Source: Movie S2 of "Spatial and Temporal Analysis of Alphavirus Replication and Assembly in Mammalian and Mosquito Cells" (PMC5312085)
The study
The authors infect mammalian (BHK) and mosquito (C6/36, Aedes albopictus) cells with Sindbis virus carrying fluorescent tags, and use live imaging and electron microscopy to follow how the virus replicates and assembles in each host.

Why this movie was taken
It is the mosquito-cell part of a comparison between the two hosts. Live C6/36 cells are infected with a dually labelled virus. Green is nsP3-eYFP, a viral replication protein; red is mCherry-E2, a viral envelope glycoprotein; yellow is where green and red overlap. Grey is the transmitted-light (differential interference contrast) image of the cells. Single panel, 60x oil objective, cells kept at 30°C. The printed clock (minutes:seconds) runs from about 1:05 to 8:01; the time after infection is not stated for this movie. Scale bar 10 µm.

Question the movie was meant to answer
Where are the replication protein and the glycoprotein in infected mosquito cells, relative to each other, and how do the structures carrying them behave over time?

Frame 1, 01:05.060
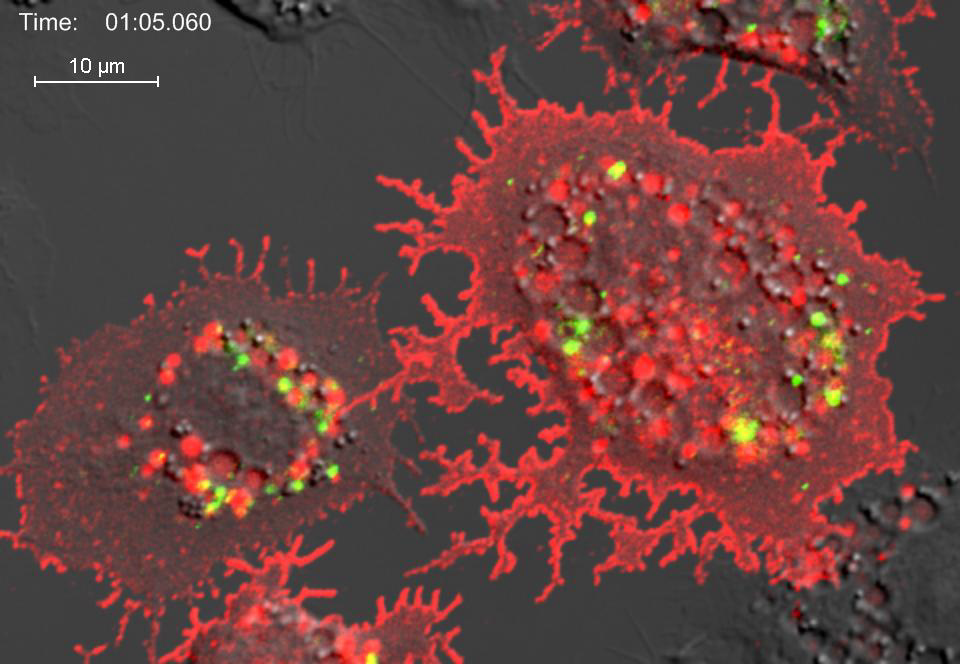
These Aedes cells are making both halves of the Sindbis programme: nsP3, part of the machinery that copies viral RNA, and E2, the envelope spike protein. In mammalian cells, alphavirus replication spherules sit on the plasma membrane and on endosome- and lysosome-derived vacuoles. In C6/36 cells they are reported mainly on the outer membrane of large E2-containing vacuoles, with glycoprotein and budded virus inside, rather than at the plasma membrane [PMC8399458]. The movie asks whether the two proteins share compartments here, and how mobile those compartments are.

Infection is already in its structural-protein phase, because E2 coats the surface of the large central cell right out along its branched protrusions. E2 also fills many round bodies, roughly 1–2 µm across, clustered around the nuclear region among vacuoles visible in transmitted light. These could be such vacuoles, export vesicles, or lysosomes, where acid-resistant mCherry can persist after E2 is degraded. nsP3 is almost confined to compact internal foci in this same zone, with little at the cell edge. Some foci overlap E2 and others abut it, which fits replication on E2 vacuoles, though light microscopy cannot prove a shared membrane. Neighbouring cells carry less surface E2, probably reflecting unequal infection stage or expression.

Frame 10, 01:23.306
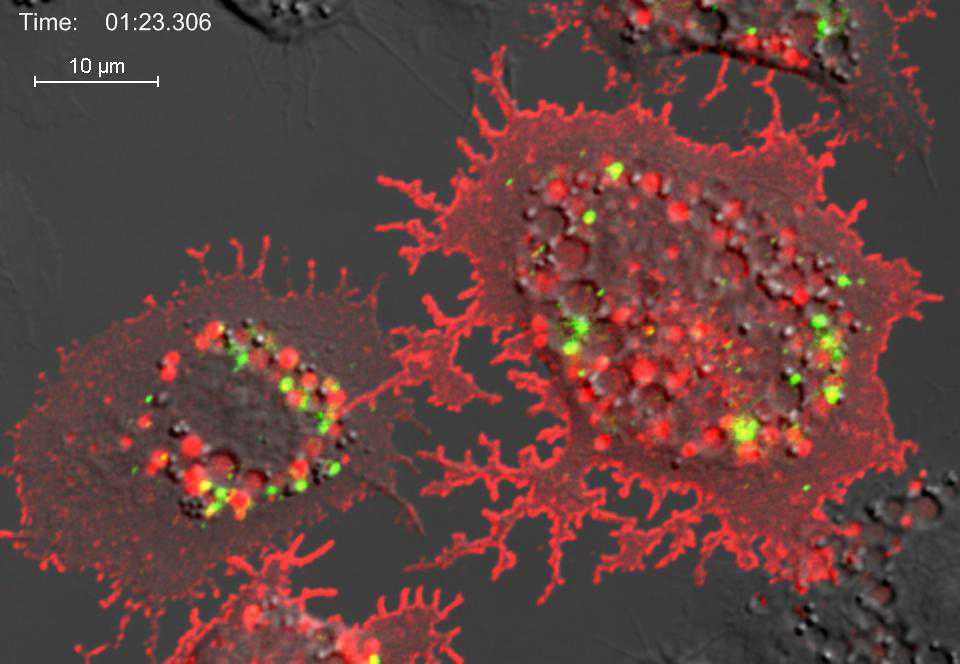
Over these 18 seconds the infected cells behave as two populations: large, nearly stationary compartments and much smaller, restless carriers. In the central cell, the main nsP3 foci and the micrometre-sized E2 bodies keep their places and their neighbours, so their contacts outlast chance encounters. They are probably tethered, or simply crowded among the vacuoles; this stability alone doesn't show that either is actively replicating or assembling virus.

Between them, the fine E2 and nsP3 puncta rearrange from moment to moment, too densely to trace individually. One small spot carrying both labels becomes distinct near the middle of the cell within the first few seconds and then stays almost still. It may have arrived and docked, or moved up into the focal plane. Its persistence makes a passing colour overlap less likely, but doesn't prove one shared membrane. The E2-coated branches barely change shape, so the motion is mainly internal traffic rather than remodelling of the cell edge.

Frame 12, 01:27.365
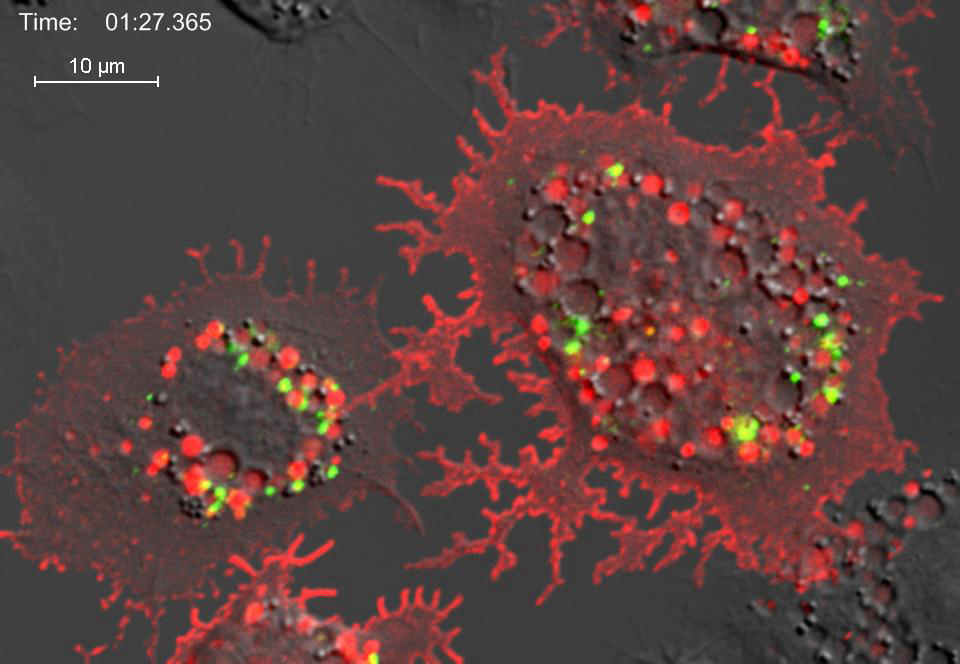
The infected cells keep their organisation over these four seconds, and what changes is probably the depth being viewed. In the central cell the fine E2 and nsP3 puncta over the middle thin out, while the E2 bodies and vacuole edges sharpen. The neighbouring cell also loses fine surface E2 speckle, and a change shared by separate cells fits a small focus shift better than a burst of transport or fusion. Some of the rearrangement I earlier called traffic may therefore also have been changing depth.

The sharper view shows E2 as filled discs in the compact bodies, with a fainter signal across several larger vacuoles. That could mean virus or E2-bearing membrane packed inside, or mCherry retained in degradative compartments. The large nsP3 cluster still abuts its E2 body, and the small dual-labelled spot stays in place as nearby puncta fade. Both associations survive the apparent shift, which favours close attachment but still doesn't prove a shared membrane.

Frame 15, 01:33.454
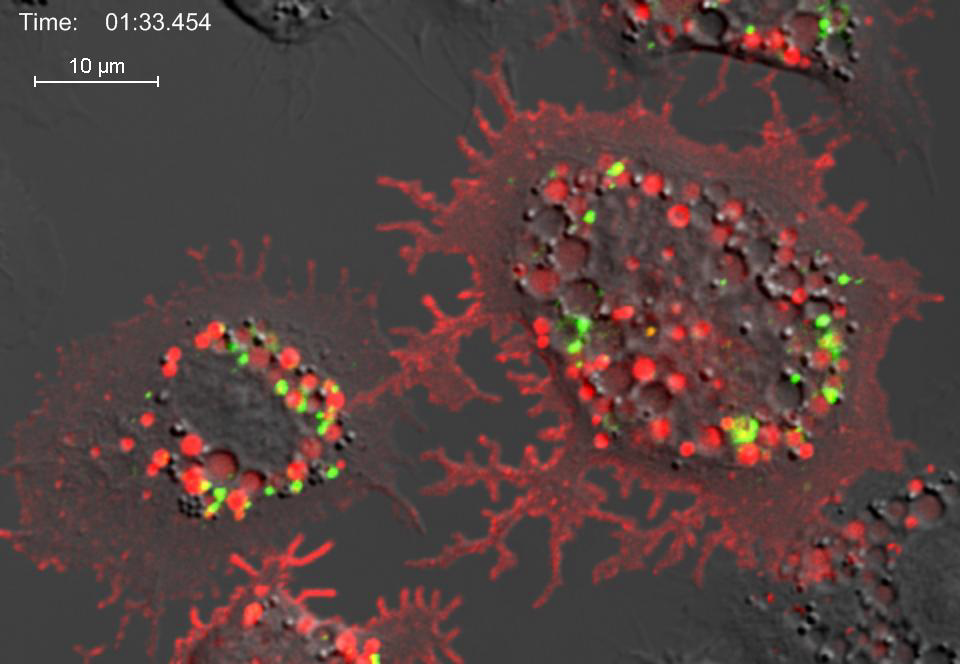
The central cell is probably not losing surface E2. The optical plane is continuing to leave its thin, spread margin. Over six seconds E2 dims across this margin and its branches, and across the left-hand cell's margin too, while the internal E2 bodies stay bright and become crisper. Bleaching or endocytosis would not readily spare those bodies while dimming separate cells together, and the branches keep their shape.

This view reveals more of how the compartments are built. The large nsP3 cluster now resolves into an uneven, notched shell with a weaker interior and some E2 signal in the notch, still pressed against its E2 body. nsP3 may therefore line a vacuole, as expected for replication complexes on endosome-derived membranes, though several clustered vesicles could look the same. One E2 body near the upper nuclear region shows a brighter rim, hinting at E2 on its limiting membrane, so the bodies may not all be uniformly filled. The dual-labelled spot has still barely moved.

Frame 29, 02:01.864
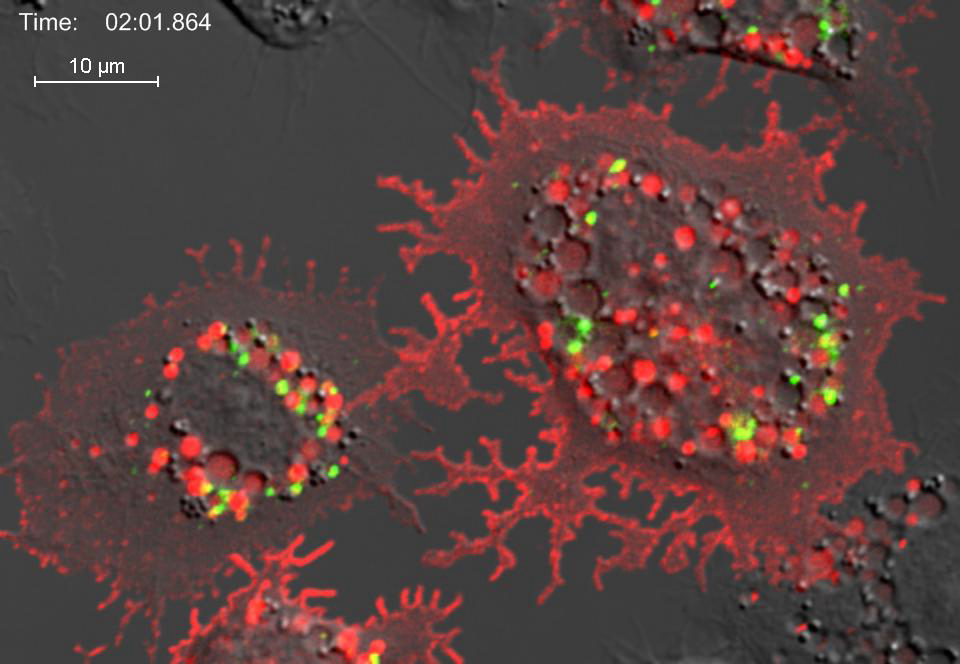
The infected cells have kept their E2 coat. It faded further until about 1:51, then returned together on the margins of both main cells, with the same branches in place. This supports the focus explanation, because bleaching could not reverse and new delivery would hardly restore separate cells in step.

The passage through depth also revises my reading of the bodies as filled discs. Several E2 bodies show bright rims and weaker centres in the deeper view, then look filled as the plane returns. Some are therefore probably vesicles with E2 on or just beneath the limiting membrane, seen through the middle and then near a cap. The nsP3 shell likewise becomes more compact.

One micrometre-sized E2 body does move, drifting steadily by nearly 2 µm over the nuclear region while most peripheral compartments keep their places. At roughly 0.06 µm/s, this is slow for continuous motor transport, so tethered movement or cytoplasmic drift is more likely. The dual-labelled spot stays put.

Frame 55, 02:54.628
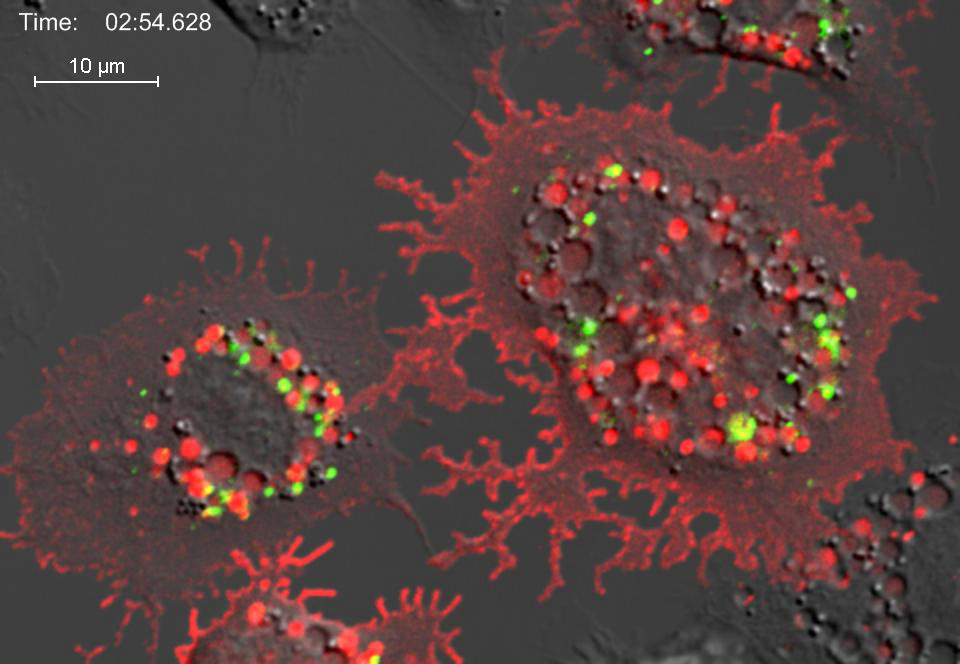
The two cells keep the same spatial plan for almost a minute: nsP3 in compact foci around the nucleus, E2 in neighbouring vesicles and on the surface. Most large foci barely move, so these look like settled compartments. The E2 body that drifted over the nuclear region slips back by about 0.8 µm toward where it came from. That reversal argues against a sustained motor run and fits a body jostled by the cytoplasm or held on a loose tether.

Contacts between compartments can change, though. A small E2 body beside the large nsP3 cluster moves 1–2 µm off it toward the cell centre, while the cluster and its larger E2 partner stay paired. The cluster now looks like a rounded, granular disc, so my notched-shell reading may depend on depth, and clustered vesicles fit equally well. An elongated nsP3 focus over the nuclear region fades gradually, probably leaving the plane, since neighbouring foci persist.

The dual-labelled spot remains near its place, now beside a patch of mixed fine puncta that could be a Golgi or endosomal zone; no marker here identifies it.

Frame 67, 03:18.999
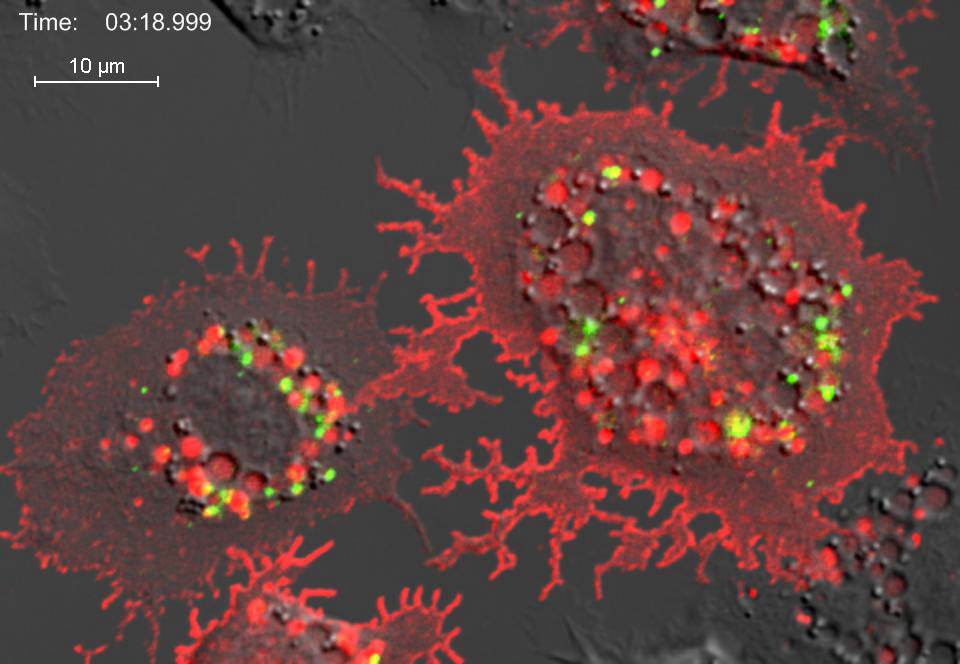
The infected cells hold most of their arrangement for these 24 s, but one small nsP3 carrier in the central cell makes a fast run. This spot, alone in the upper-left margin, has crept slowly. At about 3:07 it shifts roughly 1.5 µm within one 2 s interval, then slides another 0.8 µm along the outer side of the vacuole ring. A step near 0.7 µm/s, while its neighbours stay still, fits motor-driven transport, though no filament is labelled.

The optical plane then probably returns toward the thin, spread surface. Between about 3:15 and 3:19, E2 brightens together across the margins and branches of both main cells, too fast and too synchronously for new spike delivery. The E2 bodies and mixed E2/nsP3 puncta in the middle of the central cell look denser in the same step, so that crowding shouldn't be read as a burst of export or fusion.

The large nsP3 cluster shows weaker, partly E2-tinged gaps in its interior, which favours packed small vesicles or a convoluted membrane over a simple vacuole lining. Its E2 partner stays alongside. One E2 body at the outer side of the left-hand cell's ring shifts inward by just under 1 µm. The dual-labelled spot can no longer be separated from the central puncta.

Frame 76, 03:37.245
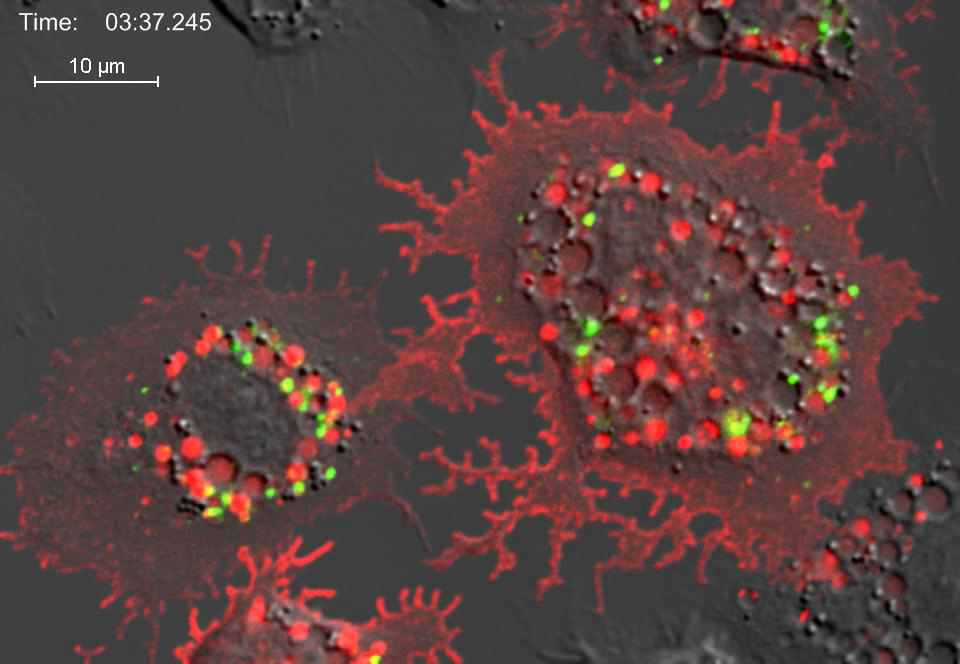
The infected cells show little internal reorganisation over these 18 s; the optical plane probably sinks back below their thin surface. E2 stays bright on the margins and branches until about 3:25, then dims progressively in both main cells while vacuole edges sharpen, which again argues against endocytosis.

The central cell's edge is not idle. One lower E2-coated branch lengthens by about 1 µm toward an unlabelled neighbour, whose ribbed, ruffling margin is spreading toward these branches. This is probably actin-based protrusion on both sides; nothing here shows transfer between them.

The change of depth partly takes apart the crowded central patch. Its haze thins to separate E2 bodies with fine E2/nsP3 puncta still among them, so the patch was probably small carriers overlying discrete vesicles, not one merged compartment. A dual-labelled spot stands out there again, but I can't show it is the earlier one.

The large nsP3 cluster becomes smaller and more irregular in this plane yet remains against its E2 partner. Real displacements are slow: the E2 body over the nuclear region creeps about 0.6 µm toward the cell centre, and an nsP3 focus at the outer edge of the ring moves outward by a similar distance.

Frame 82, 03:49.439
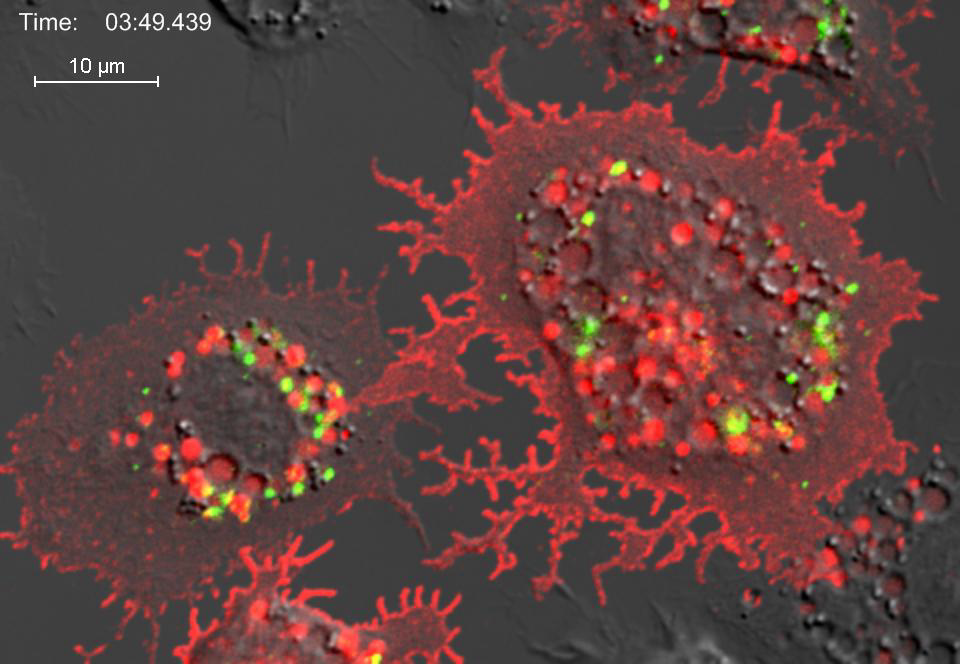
The infected cells keep their internal layout for about 12 s, while contact with a neighbour begins to reshape the central cell's edge. One lower E2-coated branch tip spreads into a small fan just as a ridge of the unlabelled neighbour's advancing margin meets it. Contact may provoke or push this spreading, but the two could also simply coincide.

In the last 2 s, E2 brightens together on the margins and branches of both main cells, and the central patch becomes denser. This third such return again fits refocusing on the thin surface better than export. The large nsP3 cluster rounds up as its E2 partner dims, but the pair stays joined, so its outline tracks depth. The E2 body over the nuclear region has nearly stopped.

A few tiny nsP3 puncta sit out in the central cell's E2-coated margin, and one near its lower edge holds its place throughout. In C6/36 cells replication complexes are reported on E2-containing vacuoles rather than the plasma membrane [PMC8399458], and nsP3 forms cytoplasmic granules with Rasputin in insect cells [PMC4573678]. Such an assembly is therefore at least as likely here, and nsP3 alone cannot identify every focus as a site of RNA synthesis.

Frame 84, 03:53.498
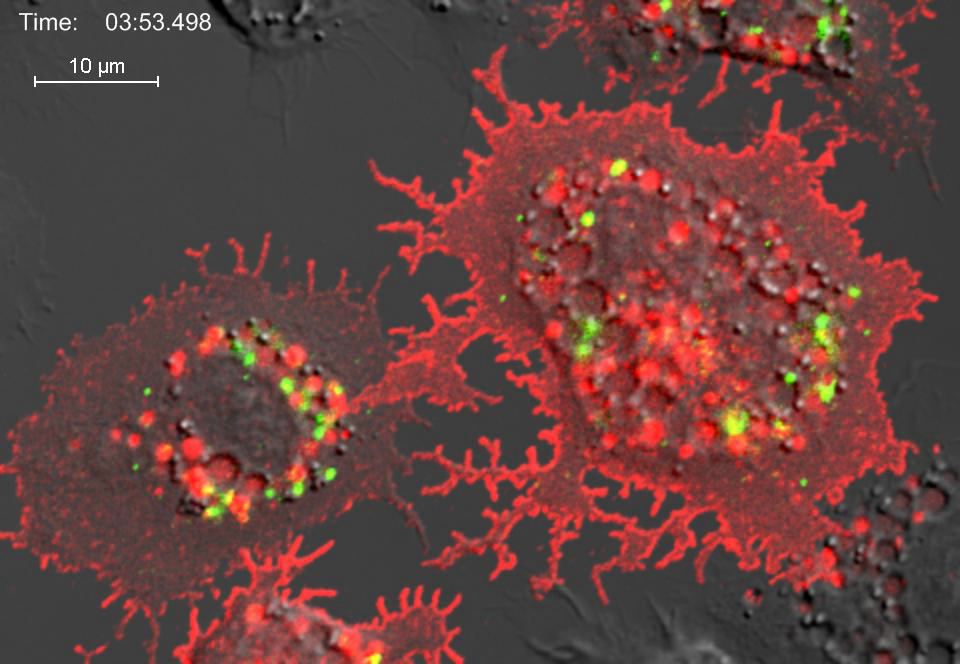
The infected cells keep their layout over these four seconds while the optical plane probably continues toward their thin surface. E2 brightens further across both main cells, now with a finer, more even texture between the branches, while internal vacuole edges soften. The E2-coated fan at the central cell's lower branch tip broadens slightly beside the ridge of the unlabelled neighbour.

The depth change suggests where the mixed E2/nsP3 carriers lie. Fine strands on the cell-free coverslip sharpen as the central patch becomes denser, so this view is likely approaching the attached side. I earlier described the small carriers as overlying the discrete vesicles, but they may lie beneath them.

The large nsP3 cluster stays against its E2 partner, with more overlap at this depth, which need not mean the two are merging. The tiny nsP3 spot in the lower margin also holds its place within the sharpening E2 coat. The margin is too thin to separate a membrane site from a cytoplasmic assembly.

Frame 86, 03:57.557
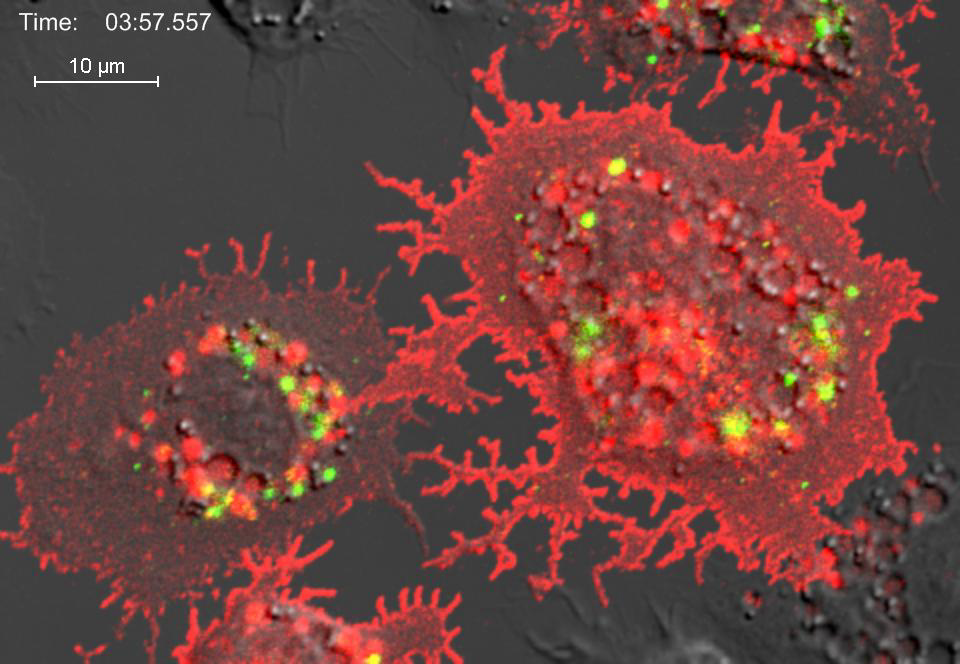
The infected cells reorganise very little over these four seconds. The optical plane probably continues toward the attached side, bringing a shallower layer of E2 carriers into view. In the central cell, the large E2 bodies around the lower nuclear region soften, while fine E2 puncta, some mixed with nsP3, become denser between the central patch and the large nsP3 cluster. This supports placing small carriers beneath the big vesicles, though it doesn't show which way they are travelling.

nsP3 compartments respond differently to the shift. The large cluster and the group along the opposite side of the ring break up into fuzzy, granular edges, as expected for clustered small vesicles, whereas two foci on the upper nuclear side stay compact. They may be smaller, denser assemblies or simply lie at another depth. The tiny nsP3 spot in the lower margin again holds its place, consistent with anchoring near the membrane.

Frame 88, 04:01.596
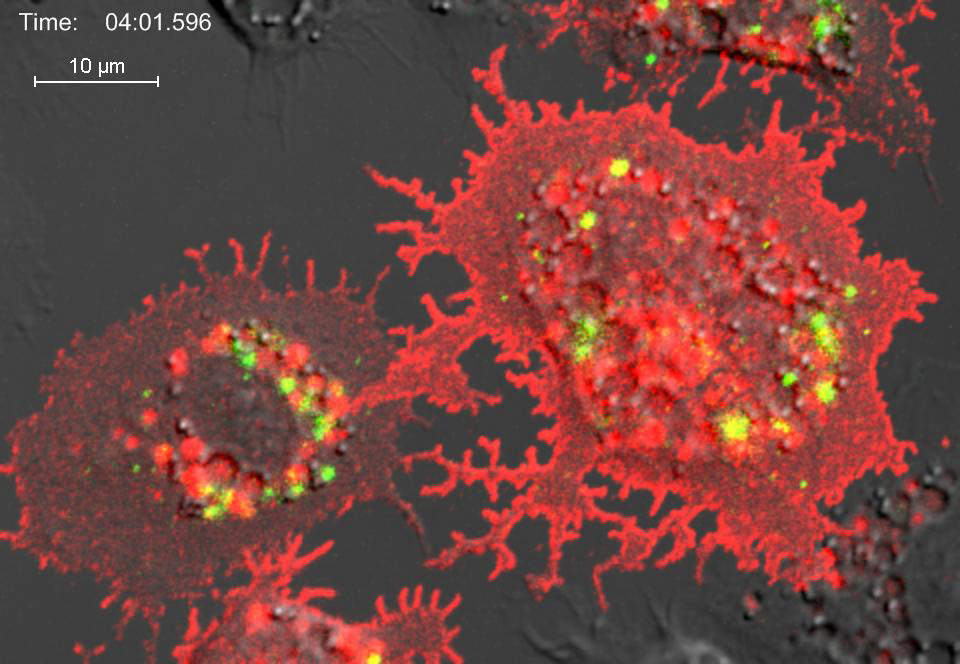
The infected cells again keep their layout. The optical plane probably moves closer still to the attached membrane, mostly in the last two seconds. E2 brightens across the central cell's margin and as a fine speckle over its nuclear region, as expected if the E2-coated lower membrane is entering the view. The neighbouring cell's sparser surface E2 brightens by a similar fraction, about 15–20%, which again points to one shared change of depth.

This adds a caution about shared compartments. The large nsP3 cluster and one of the two upper nuclear foci now overlap more with E2 without changing place, so some of that overlap may be E2 membrane or small carriers lying below them rather than E2 joining a replication compartment. That upper focus also turns more granular, which weakens my suggestion that it is a denser kind of assembly and favours a difference in depth. The tiny nsP3 spot in the lower margin stays put.

